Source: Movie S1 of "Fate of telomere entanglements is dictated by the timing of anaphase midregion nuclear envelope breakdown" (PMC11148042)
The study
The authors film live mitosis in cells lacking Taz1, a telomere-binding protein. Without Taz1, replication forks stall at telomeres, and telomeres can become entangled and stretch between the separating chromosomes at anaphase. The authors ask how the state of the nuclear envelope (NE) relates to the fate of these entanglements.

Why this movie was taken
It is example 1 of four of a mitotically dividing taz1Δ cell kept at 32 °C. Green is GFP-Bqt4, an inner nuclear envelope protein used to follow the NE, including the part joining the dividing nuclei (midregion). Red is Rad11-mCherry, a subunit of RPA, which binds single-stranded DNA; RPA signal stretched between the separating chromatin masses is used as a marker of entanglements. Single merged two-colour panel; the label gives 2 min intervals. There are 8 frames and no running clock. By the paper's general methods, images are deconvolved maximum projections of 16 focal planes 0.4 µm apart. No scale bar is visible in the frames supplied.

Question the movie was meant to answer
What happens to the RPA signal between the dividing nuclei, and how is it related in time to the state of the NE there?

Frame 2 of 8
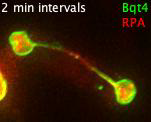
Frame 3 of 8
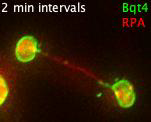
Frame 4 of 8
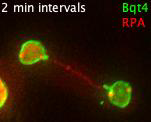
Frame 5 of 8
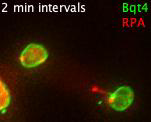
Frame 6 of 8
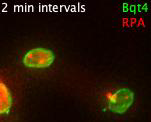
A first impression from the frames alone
Sleeve asymmetry at the first sign of Bqt4 loss precedes, and may predict, which daughter leaks and keeps the DNA. Frames: in frame 2 the sleeve on the farther daughter is still filled with RPA and Bqt4, while the other has already lost much of both. The farther daughter then has the longer stub in frame 3, loses diffuse RPA, and keeps the retracted RPA bulb in frame 5. Inference: the side that constricts its sleeve neck early may be sealed and may release or cut the DNA, while the side with an open neck drains through it and keeps the remnant. This would make early neck closure a determinant of the entanglement's fate. One cell cannot separate this from coincidence.

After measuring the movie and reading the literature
Uneven nuclear bridge halves; their meaning remains untested
In one dividing yeast cell, the brighter half of the breaking nuclear bridge lay on the side of the daughter that then lost more of the DNA-binding protein RPA and kept the leftover thread, but three sister movies are too few and too mixed to show that the bridge half predicts this.

First, the missing tests. Whether neck closure decides leakage needs a neck or ESCRT marker, a soluble nuclear reporter and many cells. None is available here; I could only score four cells.

When a fission yeast nucleus divides, its envelope is drawn into a tube that breaks in the middle, here with RPA-coated DNA still stretched through it. The first reader proposed that the half-tube still filled at the first loss of Bqt4 marks the daughter that leaks and keeps the DNA.

The asymmetry is real in S1. In frame 2 the half nearest the lower-right nucleus has twice the RPA (113 against 55) and 1.7 times the Bqt4. That nucleus then loses more RPA: relative to its sister it goes from 1.14 to 0.62 by frame 4, while both Bqt4 rims fade equally. The RPA bulb ends on its side.

Several details weaken the mechanism. RPA is already uneven in frame 1, before any gap, though less. RPA largely follows Bqt4. The stubs are equal in frame 2 and differ only in frame 3, when the brighter sleeve has lost most of its RPA but its nucleus has not. The other nucleus also loses some RPA, so it is not shown to be sealed. No neck is resolved.

The sister movies are mixed. In favour of the reader, the brighter-RPA half lies on the side of larger integrated RPA loss in 4 of 4 cells. But by nuclear median this is clear only in S1 and S2; in S3 and S4 the medians fall nearly alike up to frame 4 (0.76 and 0.69; 0.63 and 0.67), and in S2 both nuclei end with equal loss. Stub length is tied or nearly so in three cells and opposite in S3. The thread stays on the predicted side in S1 and S3, goes to the other side in S4, and cannot be scored in S2. The whole chain repeats in 0 of 3.

I first saw a second rule, that an RPA globule in the neck marks the leaking side. On checking, S2 is ambiguous, S1's spot is clear only once the loss has occurred, and I no longer count it as a finding.

The authors show this cell in Fig. 3a, state that Bqt4 retreats outward and that RPA bridges often end in an asymmetric globule, but score no sides. Some of their wild-type stubs look unequal too (by eye). I found no paper scoring this, in a search that missed the main Les1 work.

Seen: uneven halves, one-sided RPA loss and a retained bulb in one cell. Untested: leakage route, neck closure and prediction.

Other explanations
R1, the reader's model: early neck closure seals A; open B drains and keeps the DNA (about 10%). For: order in S1; direction of RPA loss in 4 of 4. Against: no neck is resolved; A was dimmer before the gap and also loses RPA; B's sleeve is nearly empty in frame 3 with a bright nucleus; S4's long lower sleeve (27 against 1 px, frame 6) belongs to the daughter losing less, and the thread recoils there. The frame 6 stub of A is short partly because its funnel is counted as nucleus.
R2, an RPA/DNA globule in the neck delays closure (about 12%). For: S3 and S4 have a neck globule on the side of larger integrated loss. Against: chosen after the data; S1's neck spot is clear only in frame 4, when the loss has happened; S2's spot is clear only in frame 4 (93 against 60; frame 3 equal, 71 and 71) and final loss is equal (0.47 and 0.46 of start). S3 medians fall almost alike to frame 4 (A 0.76, B 0.69), and B was lower from frame 1 (75 against 102). S4 medians to frame 4 are 0.63 and 0.67, and the lower quartile falls more on the other side (0.72 against 0.53); they separate only in frames 5-6.
R3, redistribution or unequal ssDNA load rather than leakage (about 12%). For: puncta persist as diffuse RPA falls; S2-S4 nuclei show RPA-poor regions. Against: total RPA of B in S1 falls to about half of A.
R4, measurement artefact: saturation, chroma blocks, masks including necks (about 6%). Against for S1: equal Bqt4 rims and large effect. It remains serious for S3 and S4.

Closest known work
PMC11148042 (opened, source) is nearest: it shows the same cell, outward Bqt4 disassembly and asymmetric RPA globules. What is left as new is only the per-daughter scoring (half-tube brightness, RPA loss, thread side) in 4 cells, with a mixed result.
PMC11228871 (opened by passages): companion screen linking midregion NE breakdown to entanglement resolution; no daughter asymmetry in the passages returned.
PMC11253665 (opened by passages): Bqt4 with Lem2 and Cmp7 in NE sealing, with nuclear protein leakage scored in mutants; not the side of an anaphase bridge.
PMC4735346, PMC12889549, PMC8324300 (search openings only): NE permeability or sealing; no entangled bridge side.
Dey 2020 and Exposito-Serrano 2020 (local NE breakdown, cited) were not found or opened; they could hold wild-type asymmetry data.

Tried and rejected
Bleaching or focus as cause of the larger B loss in S1: rejected, equal Bqt4 rims. Stub length as predictor: S1 tie, S2 and S4 near ties, S3 opposite; in S3 frame 2, before the clear gap, B was longer (33 against 28), so this depends on the frame. Leak side equals thread side: fails in S4. My own globule rule, first counted as 3 of 3: withdrawn, because S2 is ambiguous and S3/S4 medians barely separate up to frame 4. Automatic profiles were replaced by windowed numbers; S4 funnel-shaped nuclei merge with sleeves, so its lengths and sums are approximate.

